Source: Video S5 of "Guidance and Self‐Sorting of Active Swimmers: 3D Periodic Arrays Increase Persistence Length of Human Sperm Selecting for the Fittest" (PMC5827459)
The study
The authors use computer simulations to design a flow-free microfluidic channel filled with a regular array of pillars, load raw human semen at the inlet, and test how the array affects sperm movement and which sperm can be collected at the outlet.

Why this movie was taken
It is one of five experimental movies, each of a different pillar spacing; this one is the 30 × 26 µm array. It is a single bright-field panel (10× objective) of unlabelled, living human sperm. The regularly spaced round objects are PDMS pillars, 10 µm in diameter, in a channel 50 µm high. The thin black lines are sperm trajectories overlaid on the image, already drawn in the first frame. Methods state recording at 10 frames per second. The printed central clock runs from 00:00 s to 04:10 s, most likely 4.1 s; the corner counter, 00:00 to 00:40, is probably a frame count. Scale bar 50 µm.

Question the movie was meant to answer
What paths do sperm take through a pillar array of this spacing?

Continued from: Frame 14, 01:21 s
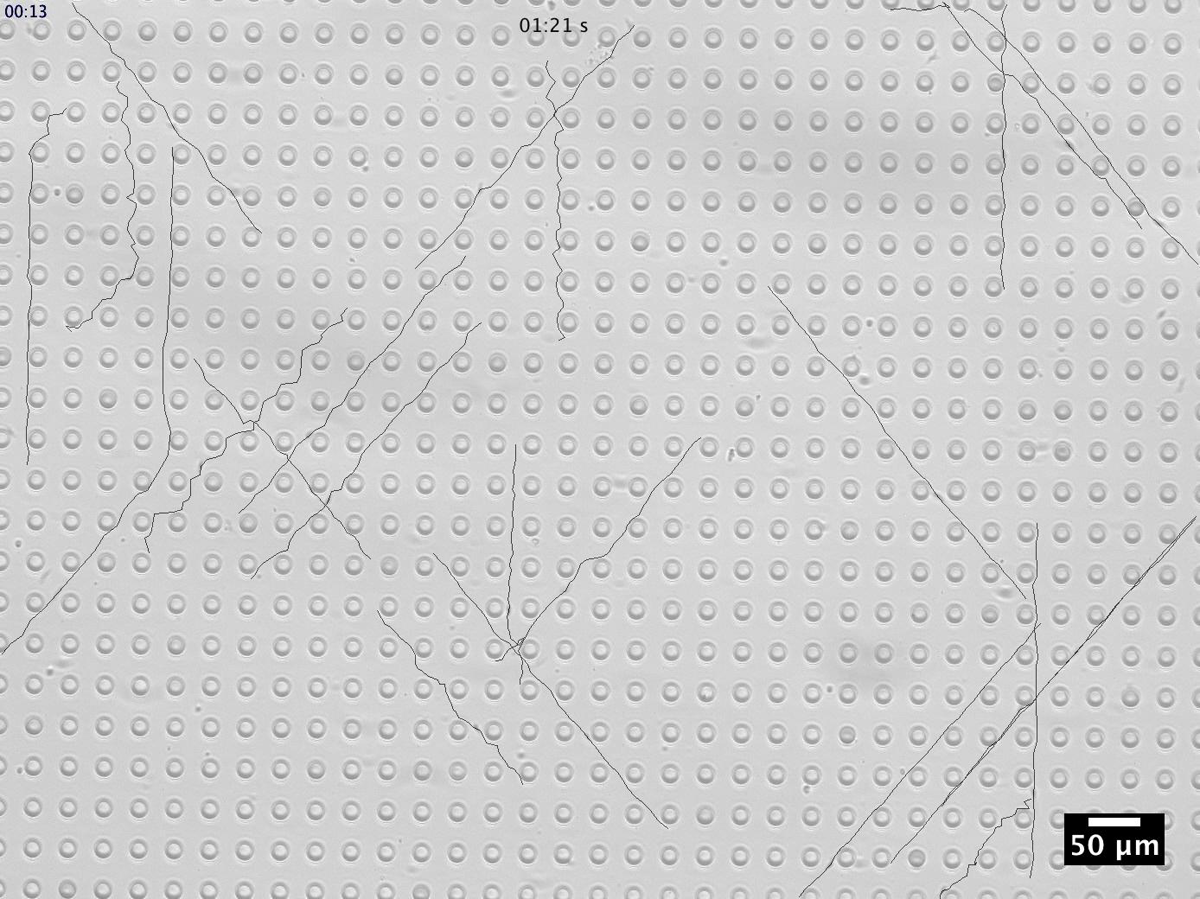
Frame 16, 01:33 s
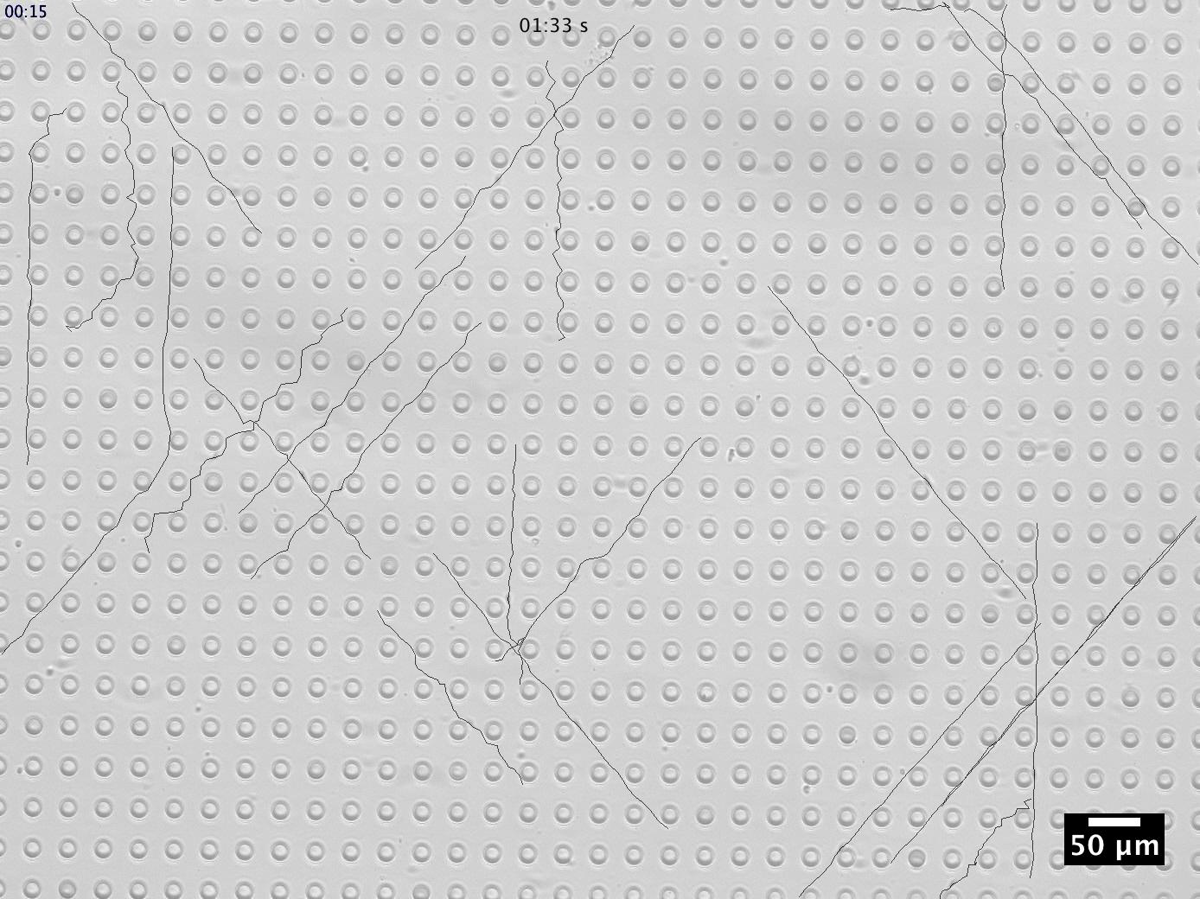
A tracked sperm changes route at a pillar. On the zigzag path at far left, the cell crosses the gap from one pillar to its row neighbour, meets the neighbour's left flank and swings upward along it, from a diagonal heading to one along the lane. Deflection by the wall is the simplest reading, since the swing happens at the flank itself, though a spontaneous turn there is not excluded.

The tracked sperm in the left-hand cluster meanwhile keep swimming up their opposing diagonals without turning, each by about 17 µm. Each now sits a little over a third of the way from the lower end of its line, as expected with about 1.56 of 4.17 s elapsed if each track spans the whole movie, which implies average speeds of roughly 60 and 80 µm/s. The middle cell has passed the point where the two lines cross, while the other has not reached it, so the crossing shows two headings sharing the lattice rather than sperm colliding.

At right, the fast untracked sperm leaves the field still on its diagonal, and the slower one above it swims on.

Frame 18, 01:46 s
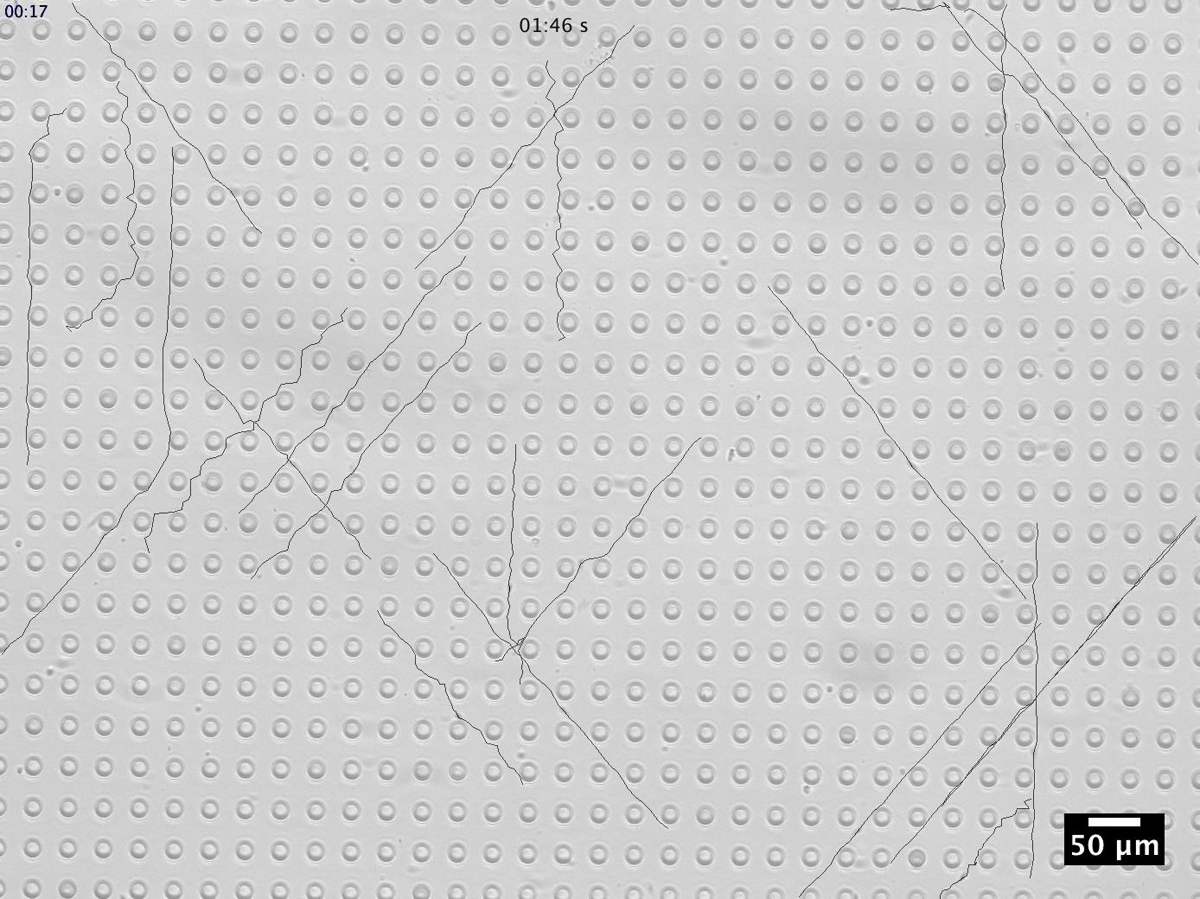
The sperm on the zigzag path now climbs the lane it has turned into, with its head swinging widely from side to side between the two pillar columns. The change of heading is therefore lasting and not one head swing: a diagonal swimmer has become a lane swimmer after meeting a pillar.

Other sperm hold their courses. In the left-hand cluster, two cells on opposing diagonals advance at about 75 and 95 µm/s, and a sperm on a staircase route climbs between them at about 70 µm/s. The rounded bodies around them hold position, so there is still no sign of flow.

The staircase path has short sideways and upward runs recurring about once per pillar spacing, while neighbouring sperm take smoother routes along the same diagonal direction. A staircase on the lattice's own scale suggests that this cell is repeatedly nudged around pillars. Its head swing, caught at different phases by slow sampling, could also make kinks, though those need not match the spacing. Because neighbours in the same array differ, the path probably depends on each cell's beat and swimming height as well as the pillars.

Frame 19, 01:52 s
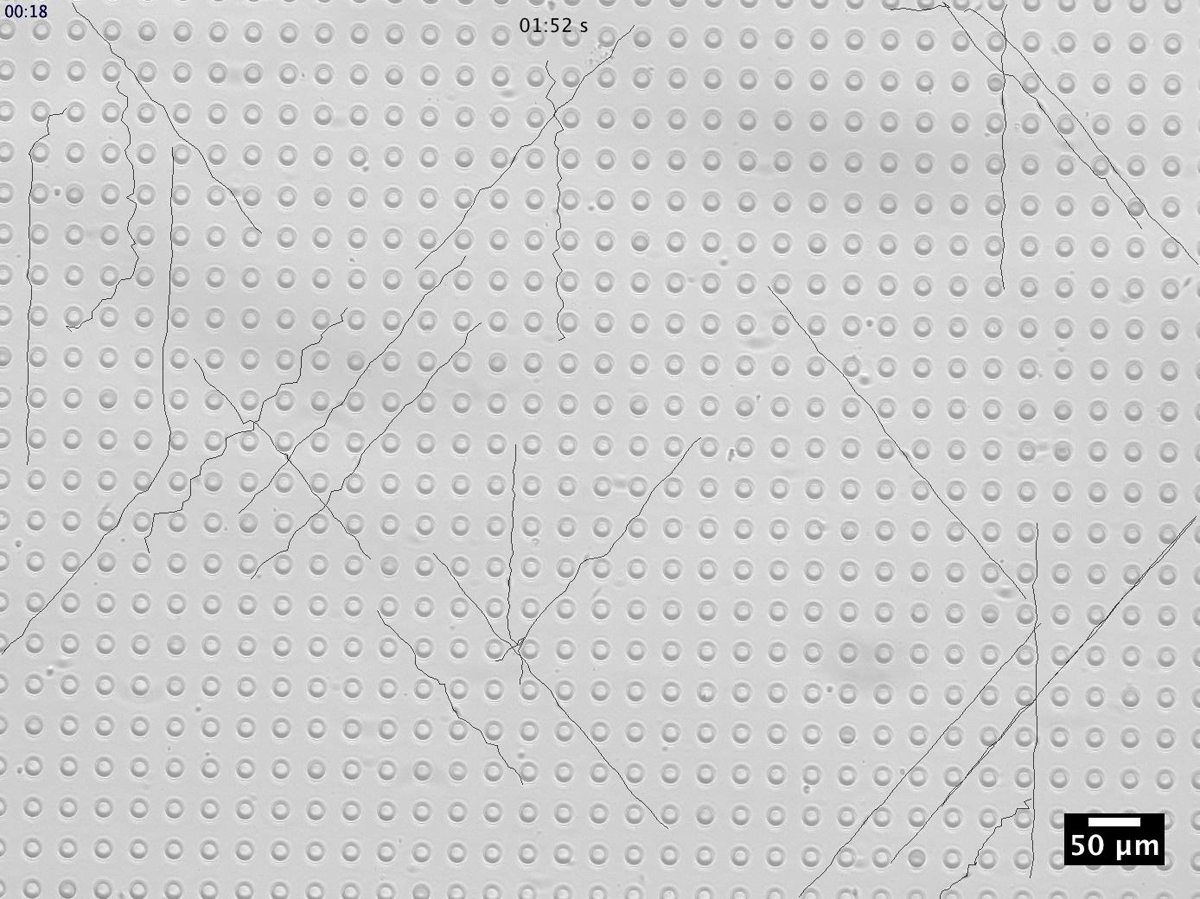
The sperm on the long diagonal at right is now caught swimming along its track without pausing at the pillars. Its small dark body moves up the line by about 10-13 µm, more than two head lengths, in one recorded frame (probably 0.1 s), and ends in the gap between two neighbouring pillars. It sits about 46% of the way from the lower end with 45% of the movie elapsed, which gives an average of roughly 95 µm/s if the track spans the whole recording. Being on schedule suggests that pillar encounters have cost it little time, so its flagellar beat has probably kept up nearly constant thrust.

This makes upward travel firmer than the left-hand cluster did. A slender untracked sperm at the far right edge also seems to advance obliquely upward, roughly 8-10 µm, leaning the opposite way. Both headings therefore pass through the same lattice. Neither cell visibly turns, so steering versus straight swimming stays open, and nearby round bodies hold still.

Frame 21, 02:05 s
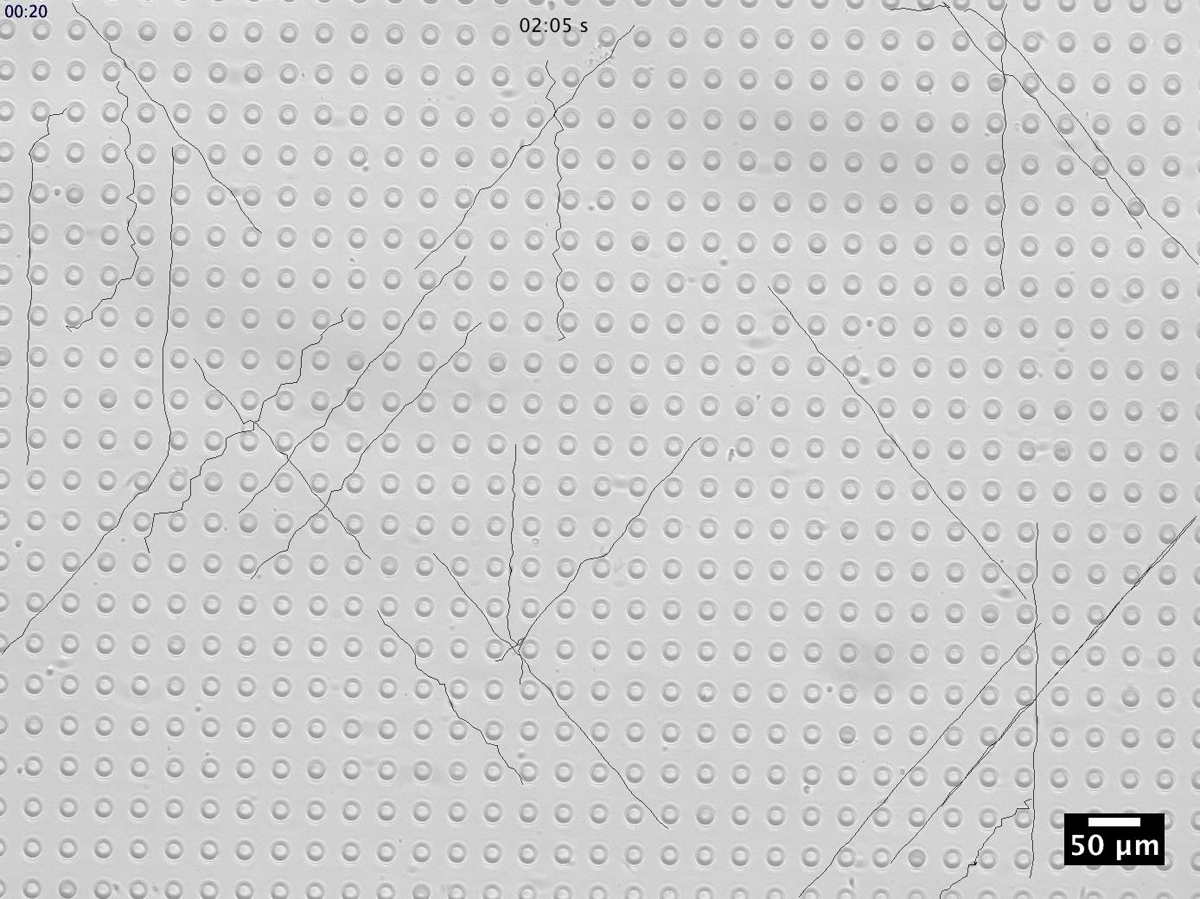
The sperm on the long diagonal keeps swimming at full pace as it passes one of the pillars. From the gap between two neighbours in a row, its small dark body slides obliquely up in two similar steps, about 20 µm in all, and ends beside the upper shoulder of one of them. If the interval is 0.2 s, that is about 95-100 µm/s. It is now about halfway along its track at the movie's midpoint, so it remains on schedule.

The even pace suggests that the close pass caused little drag or stalling, either because the flagellum slipped by with slight contact or because the cell passed at a distance set by height. Beyond this pillar the drawn track steepens slightly, then relaxes toward its former slope. That could be a small, temporary deflection, or a head swing sampled slowly; it is not a lasting turn. The rounded bodies nearby stay put, and I cannot reliably follow the untracked cell at the far right edge.

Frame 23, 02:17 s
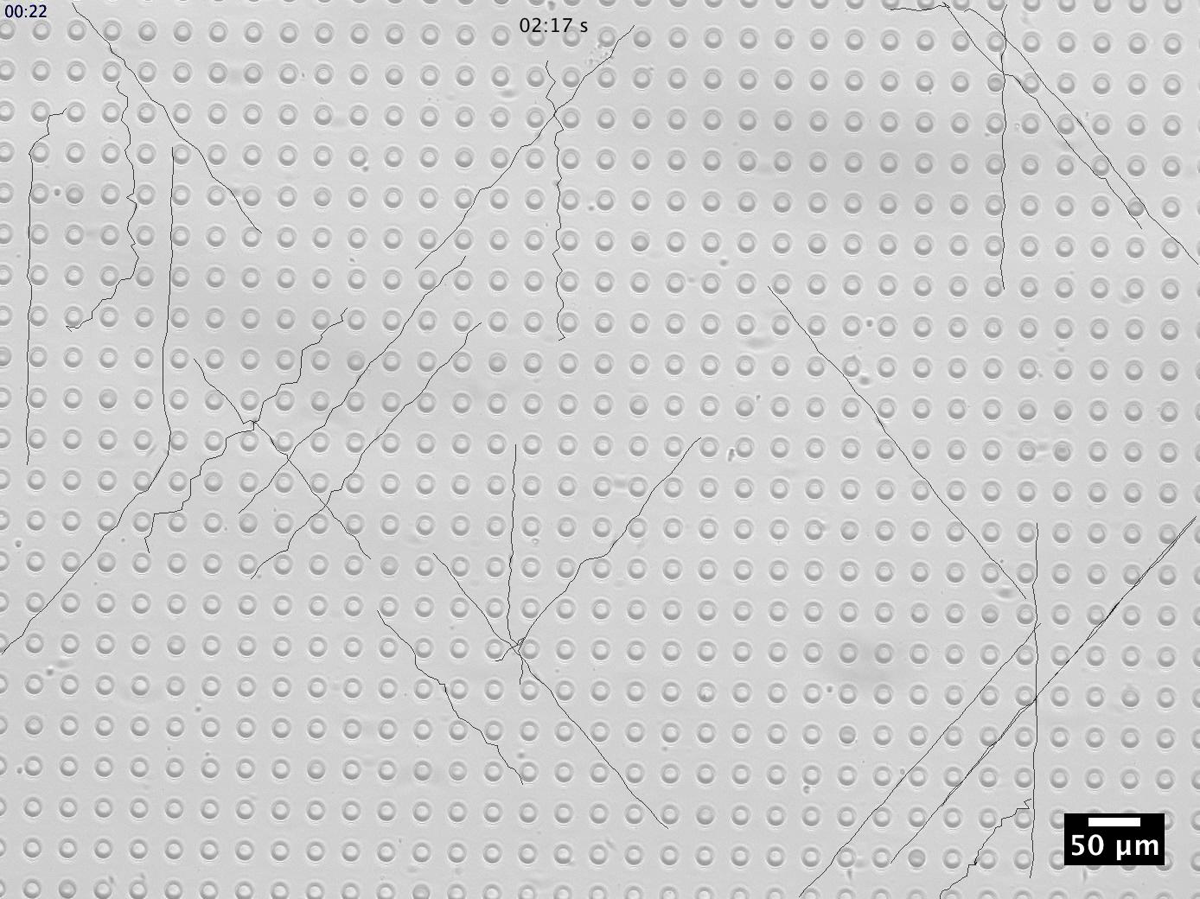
Two tracked sperm show that a pillar can cost a cell almost nothing or bring it nearly to a halt. The sperm on the long right-hand diagonal clears its pillar and keeps swimming, about 22 µm in two similar steps, or roughly 105 µm/s over 0.2 s. It is now about 56% of the way along its track with 54% of the movie elapsed, so the close pass produced no measurable slowing. Its second step runs more steeply upward than the first; a brief push from the wall could explain that, yet human sperm beat at around 20 Hz when tethered [PMC5680276], so at 10 frames per second a head swing could look the same.

At lower right, a slower sperm on a short jagged track has swum up into the left flank of a pillar and almost stops there, moving at no more than about 20 µm/s, less than half its usual pace, while its head rocks against the edge. Its heading points into the pillar instead of past it, so the beat presses the head onto the wall. Weak thrust and a square approach probably both contribute.

The nearby round bodies remain still, so each cell's own beating, rather than flow, drives its progress.

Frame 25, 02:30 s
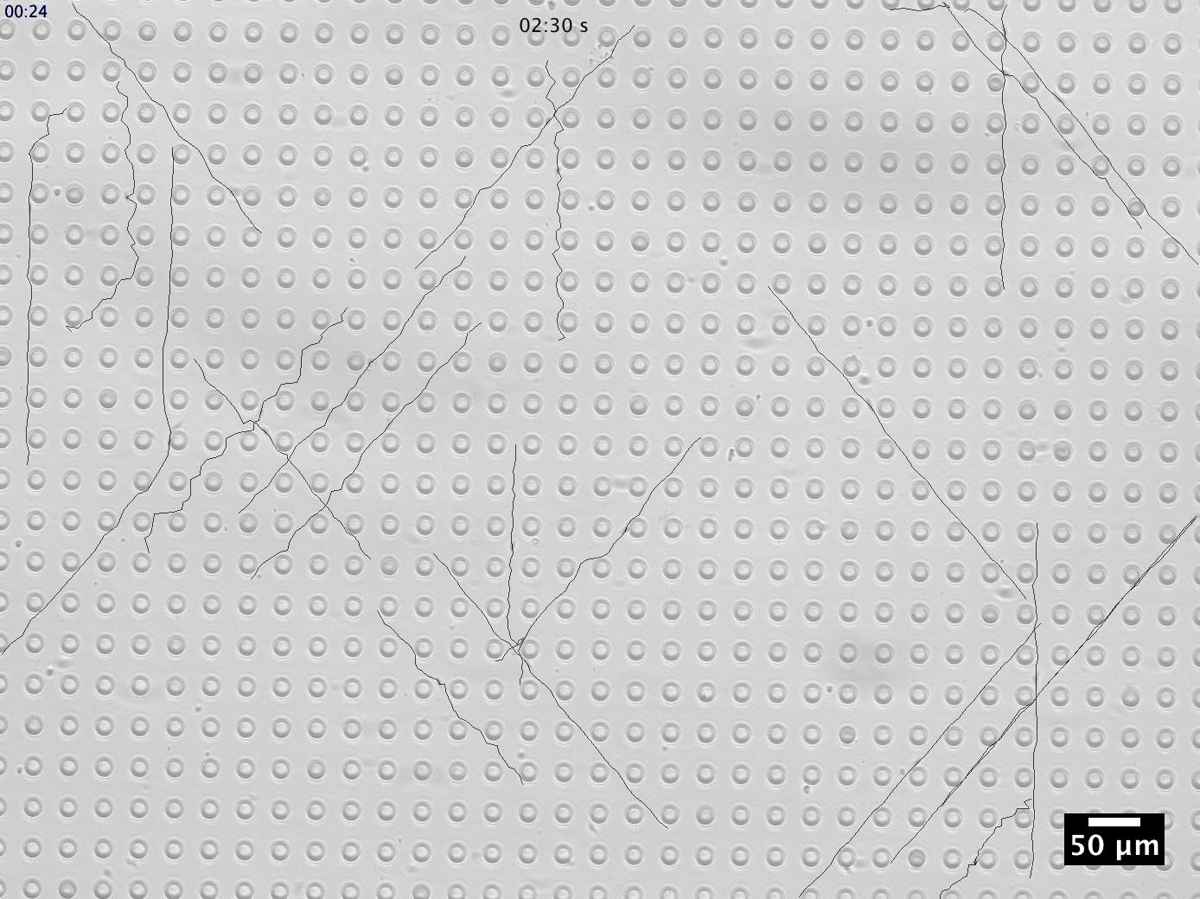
Three fast sperm converge beside one pillar in the left-hand part of the array, and one of them changes route there. Two come up parallel diagonals and a third comes up the opposite diagonal; they pass within about 10-20 µm of one another. The untracked diagonal sperm slips past the pillar's upper side and the oppositely slanted one continues up its own line. The tracked sperm behind them, swimming at about 160 µm/s, runs up against the pillar's left flank, and its body turns from the diagonal slant to nearly upright. Its drawn path bends from diagonal to lane at this place. The pillar wall is the likely cause, but the other cells were so close that a push from their flow or flagella cannot be excluded; in microchannels, human sperm do scatter off one another [PMC7299960].

Nearby, the staircase sperm passes the point where its route meets an opposing diagonal, just ahead of the cell on that diagonal, and swims on. The smoother neighbour on the long middle diagonal lies at about 58% with 59% elapsed, on schedule. The slow sperm at lower right stays pressed against its pillar, having moved less than a micrometre net.

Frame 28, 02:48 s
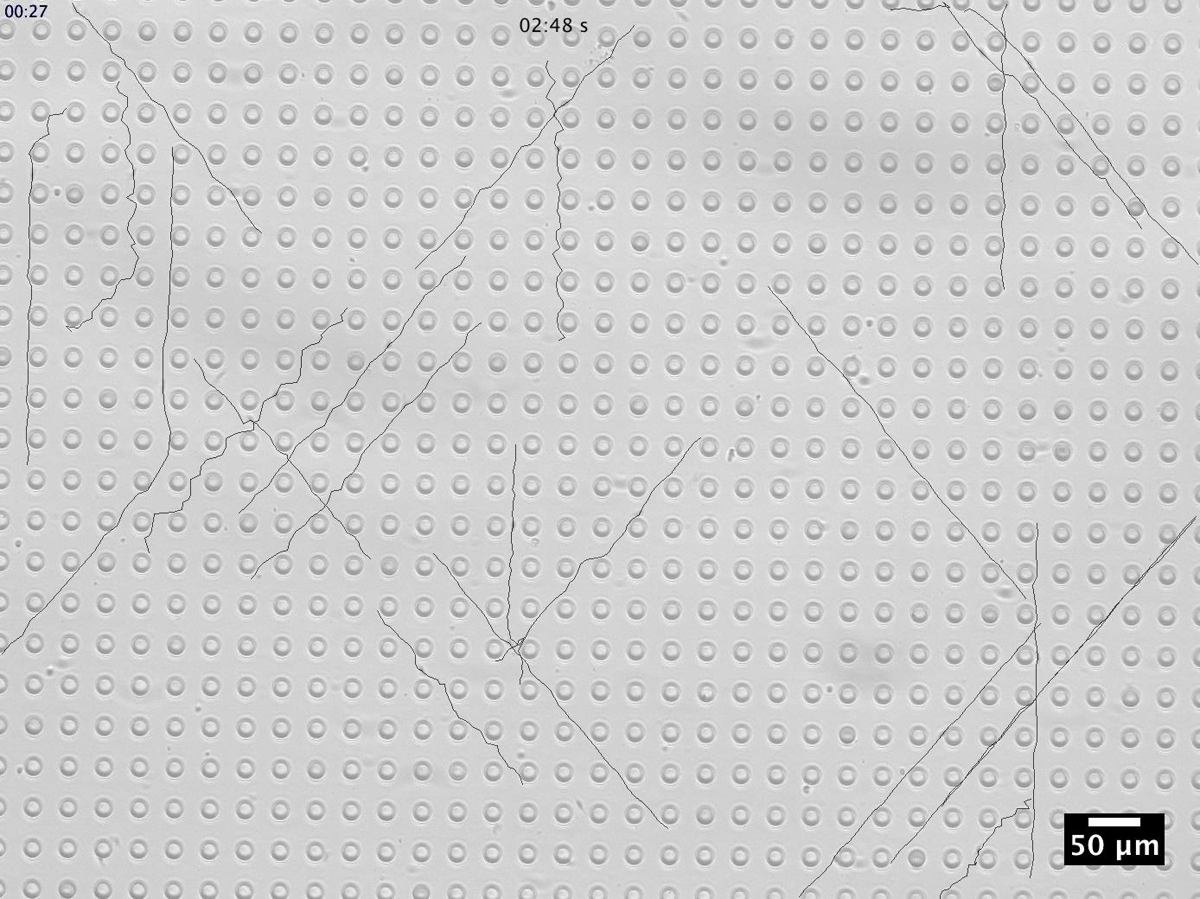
The tracked sperm that met the pillar now swims straight up the lane, about 55 µm in roughly 0.3 s and as fast as before. Its new heading, some 40 degrees from the old one, is therefore a real route change and cost it no speed. The untracked sperm that passed the same pillar moments earlier keeps its diagonal and covers about 65 µm, so two cells on nearly the same approach left by different routes. Small differences in aim at the pillar probably decide which way a cell goes.

The sperm on the long middle diagonal of the left-hand cluster keeps its steady pace, about 24 µm in 0.3 s, or near 80 µm/s, and lies about 65% of the way along with 67% of the movie elapsed. At lower right, the slow sperm creeps round the left flank of the pillar that held it, freeing itself after about half a second.

A sperm also enters from the upper edge swimming downward along a diagonal, the first seen travelling against the common direction. Nearby round bodies hold still.

